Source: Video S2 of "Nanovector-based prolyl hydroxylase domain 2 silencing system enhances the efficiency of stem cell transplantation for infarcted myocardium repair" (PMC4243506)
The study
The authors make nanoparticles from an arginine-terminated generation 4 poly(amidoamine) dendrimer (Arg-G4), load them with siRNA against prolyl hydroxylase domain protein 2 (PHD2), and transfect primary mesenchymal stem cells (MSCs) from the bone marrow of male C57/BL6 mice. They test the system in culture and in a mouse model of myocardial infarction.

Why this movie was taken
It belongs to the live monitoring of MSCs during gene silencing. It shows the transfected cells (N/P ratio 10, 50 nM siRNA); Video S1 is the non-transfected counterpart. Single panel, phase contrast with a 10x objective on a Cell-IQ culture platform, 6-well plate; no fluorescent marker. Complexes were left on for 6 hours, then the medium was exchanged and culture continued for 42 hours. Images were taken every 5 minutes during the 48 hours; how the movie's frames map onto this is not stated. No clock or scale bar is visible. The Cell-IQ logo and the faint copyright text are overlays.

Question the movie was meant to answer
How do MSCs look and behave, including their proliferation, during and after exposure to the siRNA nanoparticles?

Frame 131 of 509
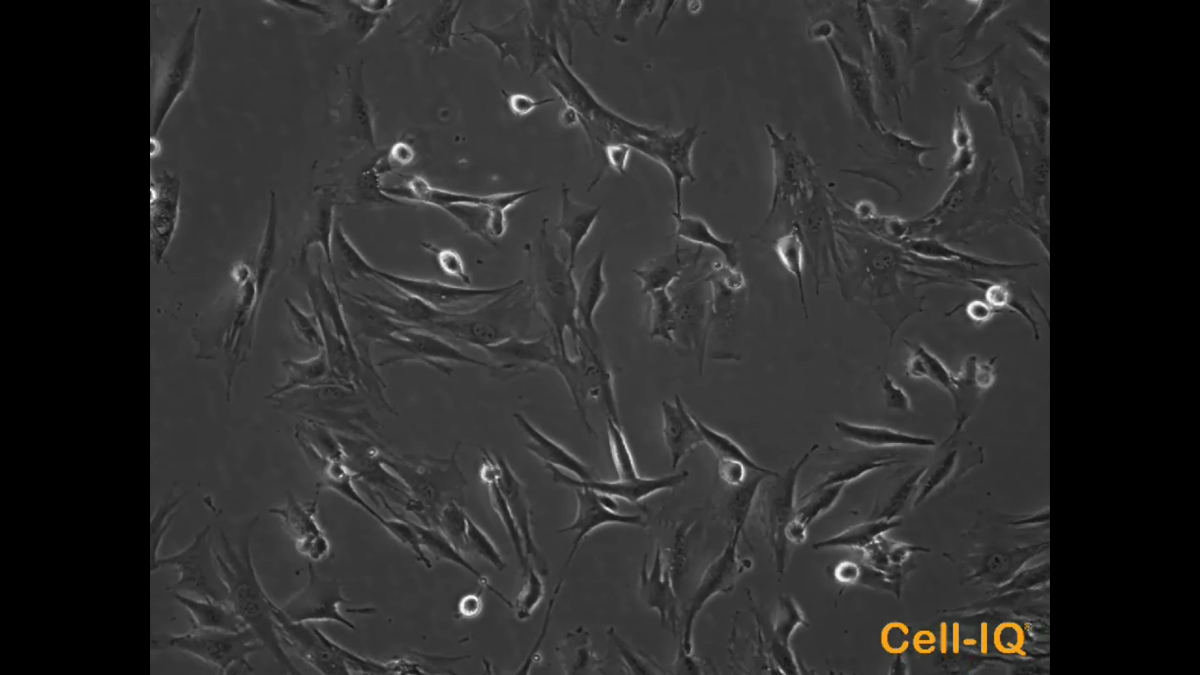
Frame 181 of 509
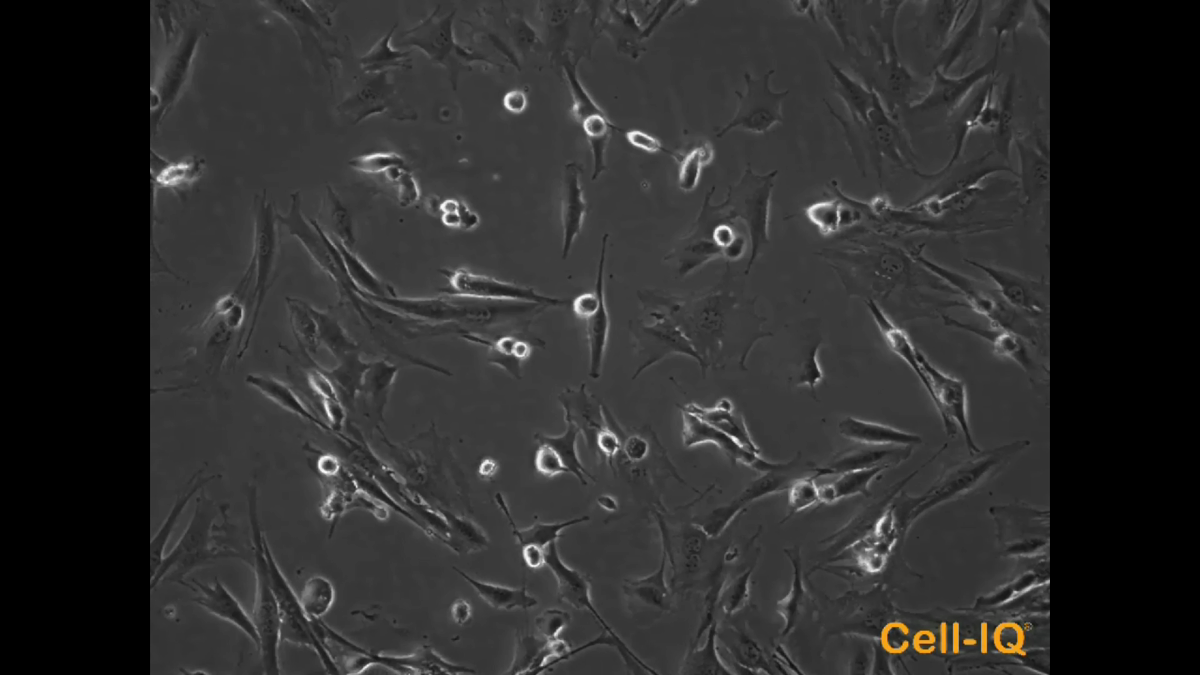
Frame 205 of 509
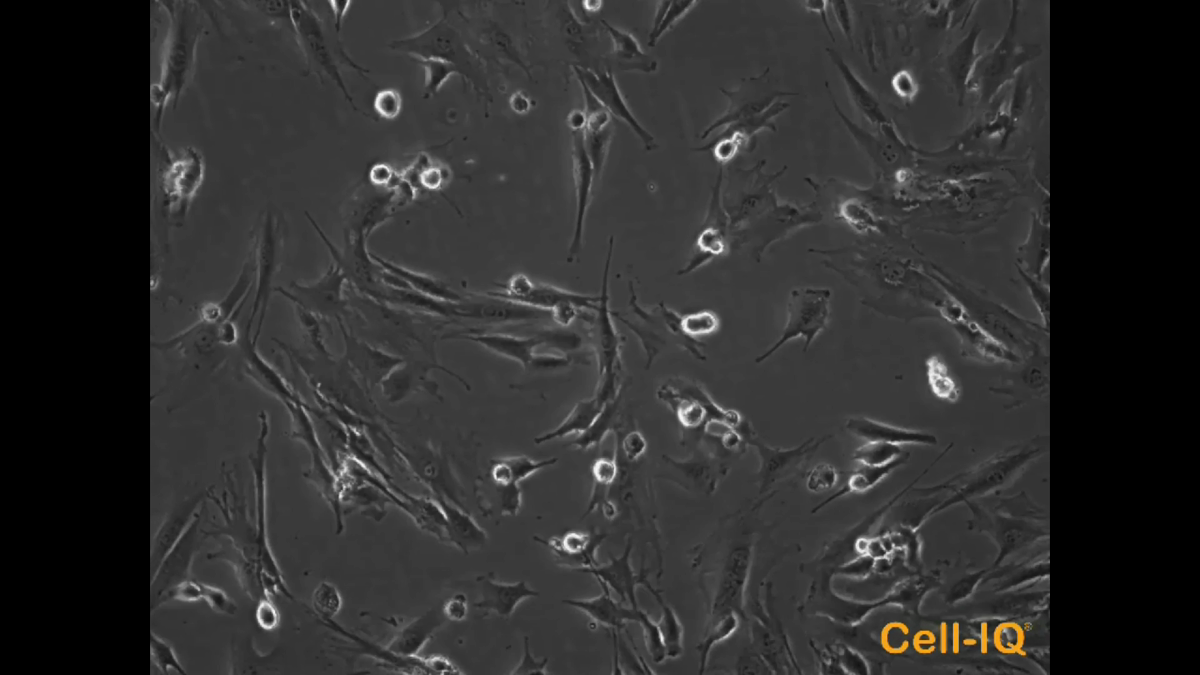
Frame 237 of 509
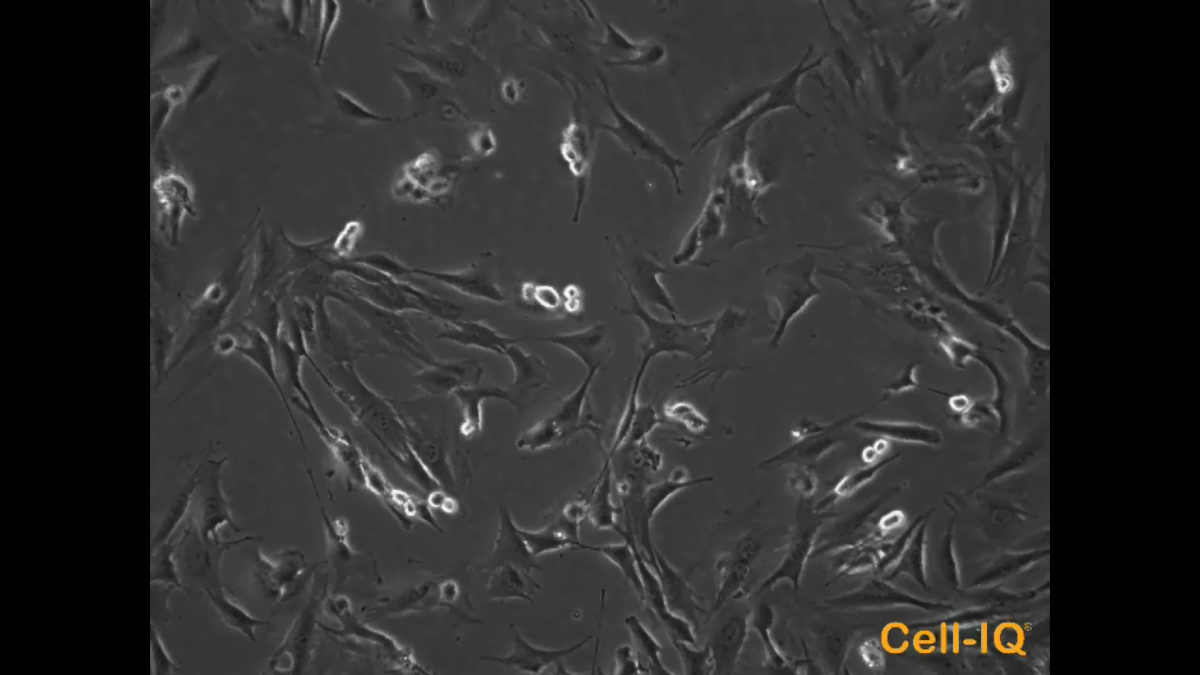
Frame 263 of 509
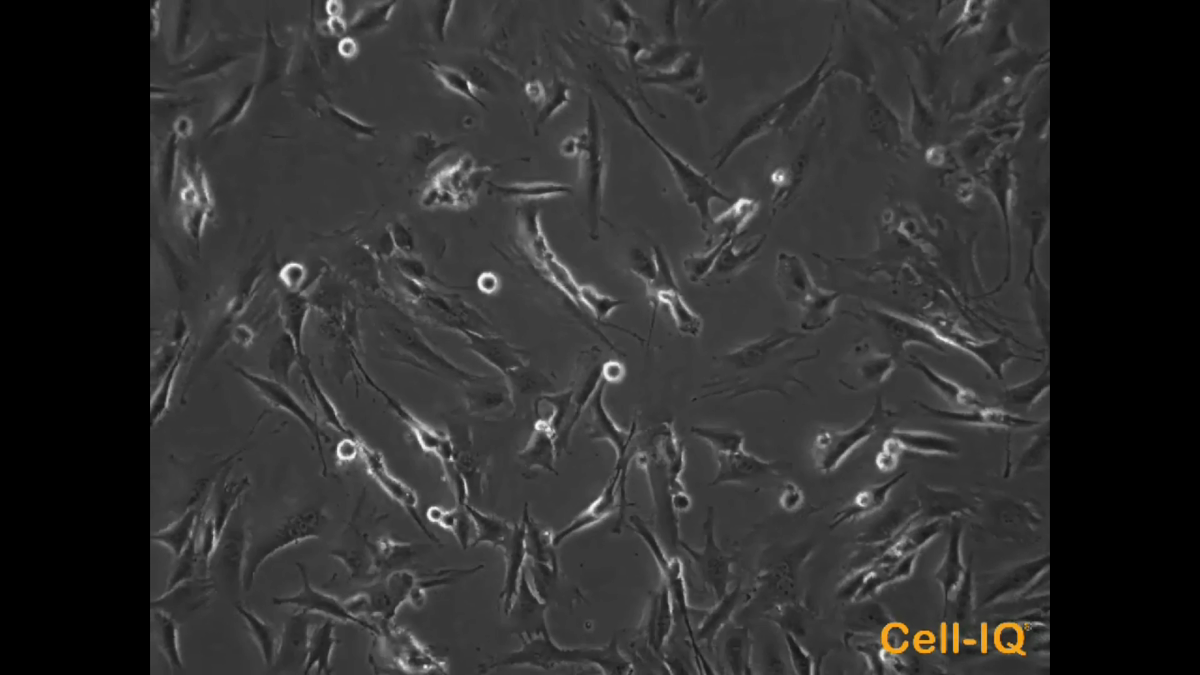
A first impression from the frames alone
Delayed, reversible retraction phase and coverage plateau before regrowth. Seen: round, tailed and lobed cells become conspicuous around frames 131-237, well after the start, while divisions continue. Textured area stays near 43-47% until about frame 180, then rises to about 86%. The summary reports that the untransfected movie rises without this plateau over the comparable period and then follows nearly the same curve. Inference: the cells may pay a transient adhesion cost after polycation exposure, with onset hours after uptake (endosomal damage, altered contractility), rather than suffer acute membrane lysis. With one field each and different starting densities, this is only a hypothesis.

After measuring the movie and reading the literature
Treated cells' covered area stalls, then resumes
In the single filmed field of nanoparticle-treated stem cells the covered area stalls for about 15 hours before filling, but the cells that round up for hours in this window often go dim and stay that way rather than recovering, the untreated film shows the same, and the difference between the films is not secure once starting crowding is allowed for.

The tests that would settle this cannot be run: there is one field per condition, no death dye, no empty carrier and no scrambled siRNA. The density check that could be run weakened the contrast. After allowing for starting coverage, the movie effect on block growth was -0.0075±0.0049 per hour, about 1.5 standard errors.

What is seen is a pause in covered area. The 509 frames hold 143 distinct pictures, about 20 minutes apart, and the paper's timed stills fit that clock. Between about 2 and 17 hours the treated field gains 0.0018 of its area per hour against 0.0130 in the untreated field; after 20 hours both fill alike. The treated field starts denser, and denser blocks grow more slowly in general.

The round cells do not support a reversible adhesion cost. I viewed every body that stayed bright for more than about two hours and began before 22 hours: 29 treated and 21 untreated. Fifteen of 29 and 11 of 21 ended as dim, unspread bodies or debris. About four and three re-spread or were never truly round; the remainder, about ten and seven, were unclear. These are unblinded readings. The dim ending resembles cell death as described label-free in PMC6994697, but membrane failure and death type are untested. The proportion is about half in both films, so it does not point to the particles.

The number of such bodies does hint at the particles: 29 new ones against 15 at 8 to 24 hours. Yet p moves from 0.008 to 0.33 with brightness threshold, and the order reverses before 8 hours (3 against 10). Treated rounding peaks at 17-18 hours; untreated peaks at 9-10 hours at two thresholds but not the third. Total bright objects do not fall back, as short events, including mitoses, increase later. Shared fluctuations (r=0.66) and a shared focus shift add noise.

The paper reports slower proliferation only to 8 hours and similar low apoptosis at 48 hours. Its Fig 4B shows treated cell number still rising, from about 1.3-fold at 8 hours to 1.8 at 24 hours. Flat area is therefore not a flat cell number in the paper's data; cells may narrow, or this field may be atypical.

The nearest report is the source paper. What is left as new is the longer area stall in its movie and the frequent dim ending of long-rounded cells in both films. Carrier toxicity (PMC9197904, PMC8144105) and density-dependent growth curves (PMC5133759) are known. I rate it a modest, mostly ordinary case.

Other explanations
1. Reversible adhesion/contractility loss after endosomal damage (first reader): 0.1 as main cause. For: retraction precedes rounding; about 4 of 29 and 3 of 21 tracks re-spread or stayed alive. Against: 15 of 29 and 11 of 21 end dim/unspread, also without particles. Endosomal damage untested.
2. Starting density and field choice alone explain the V1-V2 contrast: 0.45 (concerns the contrast, so overlaps the main explanation). For: starting coverage predicts block slope, movie effect about 1.5 SE. Against: at matched starting coverage 0.45-0.75, V2 blocks still tend lower (p=0.054, non-independent blocks).
3. Genuine transfection-specific delayed toxicity: 0.25. For: 29 vs 15 at 8-24 h and later V2 peak. Against: threshold dependence, reversal at 0-8 h, one field, equal death fraction.
4. Medium exchange at 6 h: 0.15 as trigger. V2 rounding rises from about 6-8 h, but the peak is 10+ h later; whether V1 was exchanged is not stated in passages read.
5. Mitotic rounding alone: 0.05; these bodies last over 2 h and about half end dim.
6. Focus/encoding artefact alone: 0.05; shared fluctuations are real but the early divergence is not shared.
7. PHD2 knockdown: 0.05; untestable.

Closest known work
NEAREST: PMC4243506 (source, passages and Figs 3-4 opened): same cells and movies; early slower proliferation to 8 h. Left as new: area in the filmed field stalls to about 17-18 h, and long-rounded cells often end dim in both films.
PMC9197904 (passages): G4 PAMAM-siRNA lowers HeLa viability with N/P at 24 h; different surface, cell, endpoint assay.
PMC8144105 (passages): cationic PAMAM causes apoptosis, detachment at 48 h in breast cancer cells; naked dendrimer, stills.
PMC6994697 (passages): label-free time course of apoptosis and lytic death in prostate lines; similar morphology, different cause.
PMC10349065 (passages): marrow stromal cells engulf apoptotic cells; engulfment not shown here.
PMC5133759 (passages): starting density changes silencing growth curves; supports the density caution.
PMC4619820 (passages): loaded polyplex lowers viability in some glial cells; no matching time course in passages read.

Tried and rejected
All 509 frames as independent (only 143 distinct). Round-cell counts without lifetimes. Detrended coverage bumps as biology (r=0.66 shared). 'Most rounded cells die' (first counted on selected 16+16; full review gives 15/29 and 11/21). 'Growth stall' (Fig 4B counts keep rising). A firm transfection excess (threshold 75 p=0.33; reversed at 0-8 h). A density-independent plateau difference (movie effect about 1.5 SE). Manual cell counts were not reliable enough to use. No search hit matched a timed rounding-death wave after Arg-PAMAM siRNA in MSCs; searches were limited.

